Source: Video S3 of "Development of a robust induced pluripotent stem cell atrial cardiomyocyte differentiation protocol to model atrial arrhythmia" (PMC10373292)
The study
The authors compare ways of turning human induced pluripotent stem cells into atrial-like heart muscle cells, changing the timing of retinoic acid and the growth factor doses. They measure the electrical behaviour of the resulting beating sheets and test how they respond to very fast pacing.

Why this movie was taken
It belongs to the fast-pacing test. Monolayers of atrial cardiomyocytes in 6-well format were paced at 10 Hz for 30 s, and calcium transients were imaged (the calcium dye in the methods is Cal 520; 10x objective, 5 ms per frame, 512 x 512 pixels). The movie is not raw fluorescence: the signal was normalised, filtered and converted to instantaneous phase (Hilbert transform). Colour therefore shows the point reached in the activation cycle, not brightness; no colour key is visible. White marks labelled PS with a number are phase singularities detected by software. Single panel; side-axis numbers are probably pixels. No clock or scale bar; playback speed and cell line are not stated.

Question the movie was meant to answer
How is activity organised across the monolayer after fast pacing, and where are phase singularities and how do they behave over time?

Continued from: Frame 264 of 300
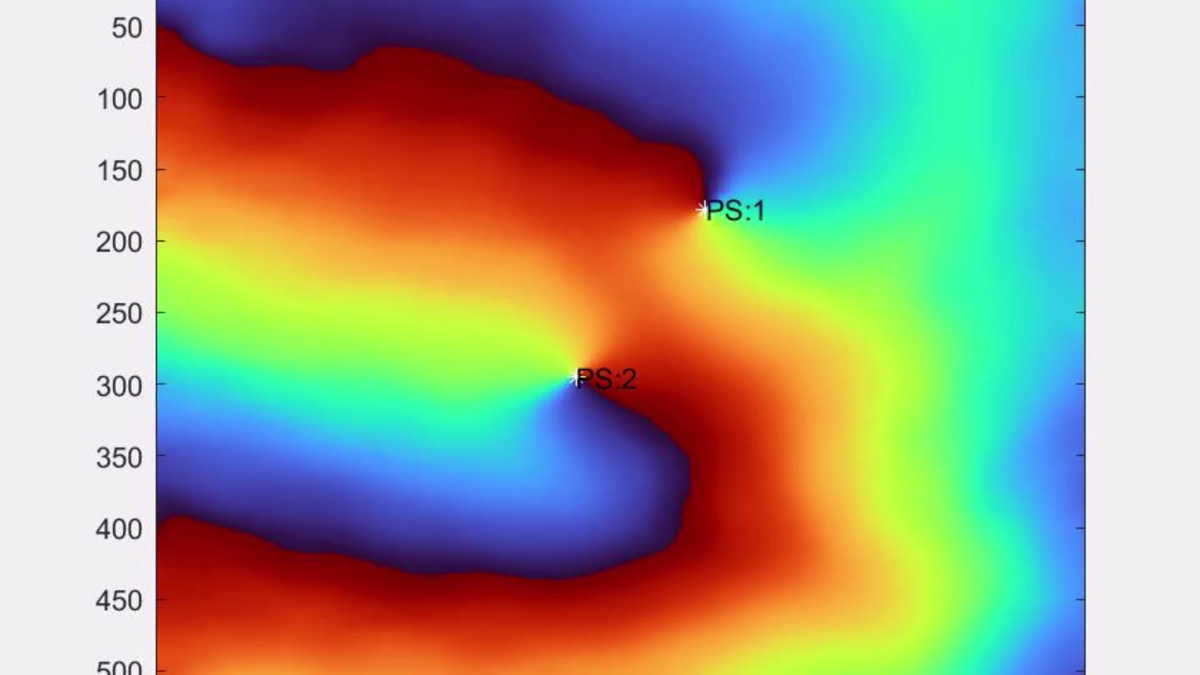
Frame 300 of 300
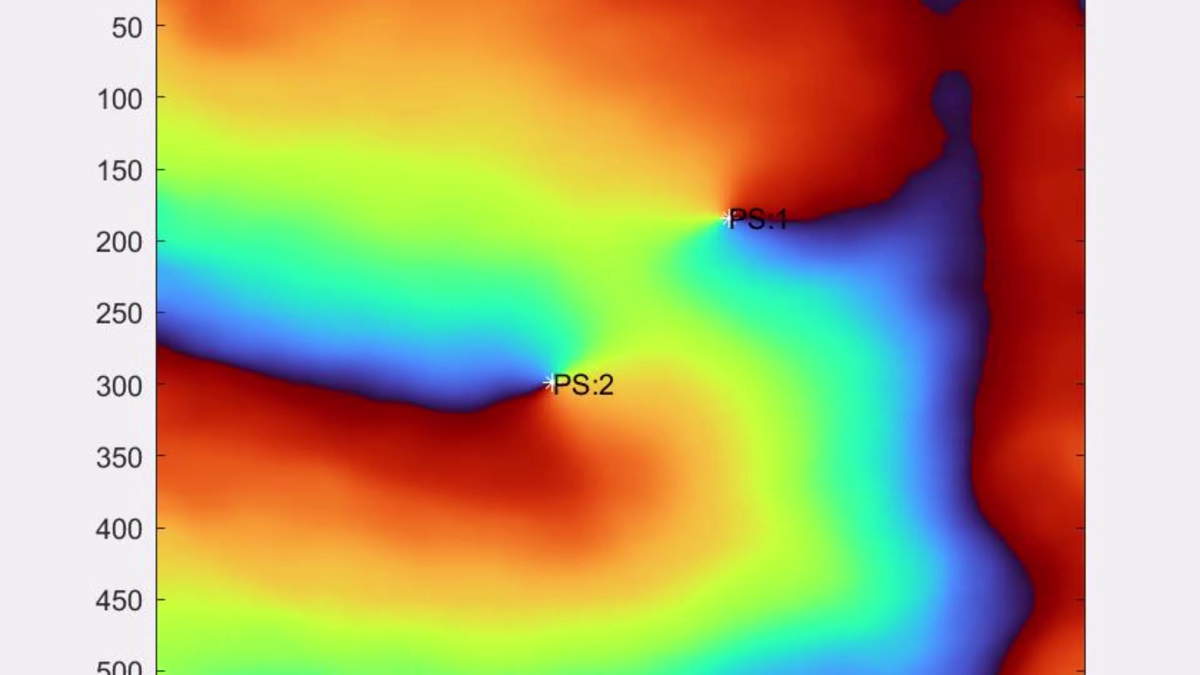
Re-entry persists to the end of the recording: PS:1 and PS:2 complete just over three more clockwise turns at about eleven frames each, with no circuit ending and no new singularity marked. The activity therefore sustains itself while recorded, although nothing here shows how it began after pacing.

At matching stages, the cores end farther apart by roughly a sixth, but not by steady parting. They swing apart within the first turn, close again over the next two, and part once more in the last, as PS:2 retreats toward the near margin and PS:1 edges toward the far one. This repeated reversal fits meander, probably from uneven recovery around each tip, but filtering and phase conversion are least reliable near a recording's end.

Cells along the far margin again fire early, first in patches and then together. Their front meets PS:1's arm and pinches the late-phase cells into a narrow strip with a swollen tip. No singularity is marked there, so this is probably two waves cancelling, without a new wavebreak.

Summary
Atrial cardiomyocytes pass excitation to one another through gap junctions, and each firing releases calcium that must be cleared before the next. Here this normally orderly spread is replaced by re-entry: waves around PS:1 and PS:2 keep returning to cells that have recovered enough to fire again. Both circuits are present at frame 1 and turning clockwise by frame 4. Their fronts collide, cancel and exchange outer arms by frames 6–9, yet both cores survive. Full turns are confirmed by frame 67. The tissue completes about 27 unbroken cycles over 300 frames, about 11 frames each. On the near-margin side, the front travels from PS:2's territory toward PS:1's in each cycle. PS:1 creeps to a new seat nearer the far margin between frames 109 and 164 and does not return to the old one. The cores then swing apart until about frame 187, lie closest from about frame 209 to 255, and part unevenly by frame 300. A wave from the far margin returns each turn. There is no clock. Phase advances in a repeating pattern of two short steps and one longer by a third, as if three of every ten source frames were kept. If each source frame is one 5 ms exposure, a turn lasts about 0.18 s, slower than the 10 Hz pacing; this is an inference. Rotors in another human stem-cell atrial sheet averaged 312 ms (PMC5509676).

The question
The movie answers this partly. Activity in the imaged area is organised re-entry, not synchronous beating or disordered multiple wavelets. Two clockwise singularities lie in the middle of the field and are marked in all 300 frames. A third mark, PS:3, appears only in frames 136–138, in the far-margin corner, where the companion fluorescence movie is dim, so it is probably noise. PS:1 relocates and both cores meander, so neither is rigidly fixed, although both stay in the middle of the field. The mean rhythm hardly changes. The movie does not show pacing, initiation, spontaneous termination, membrane voltage or the whole well. It therefore cannot prove that 10 Hz pacing caused the rotors, nor show how they end.

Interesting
First, both circuits share a handedness in every frame. Their counter-rotating partners may lie outside the field, or waves may circulate around the well edge. The shared handedness is very secure; its explanation is not. Whole-well voltage and calcium mapping, including the onset, would test it.

Second, PS:1 relocates without a clear change in rhythm. The companion fluorescence movie, apparently of the same sheet, shows a similar shift, so the move is unlikely to come from phase conversion alone. Weak anchoring, or collisions that reset recovery around the tip, could cause it. The move is secure; the mechanism is a guess. Map connexin 43 and connexin 40, cell alignment and non-muscle cells at both seats, then reinitiate re-entry to see whether they recur.

Third, the wave's crossing time between the circuits along the near margin varies from about 4 to 7 frames. It is longest near frames 54, 153–163, 195 and 240, and shortest near 118–130 and 271–293, although the mean period barely changes. Crossing may be delayed from beat to beat by incomplete recovery or shifting collisions. Confidence is moderate, since filtering can distort phase and the movie's uneven frame steps add some jitter. Unfiltered voltage maps, with a gap-junction enhancer or altered refractoriness, would distinguish these causes.

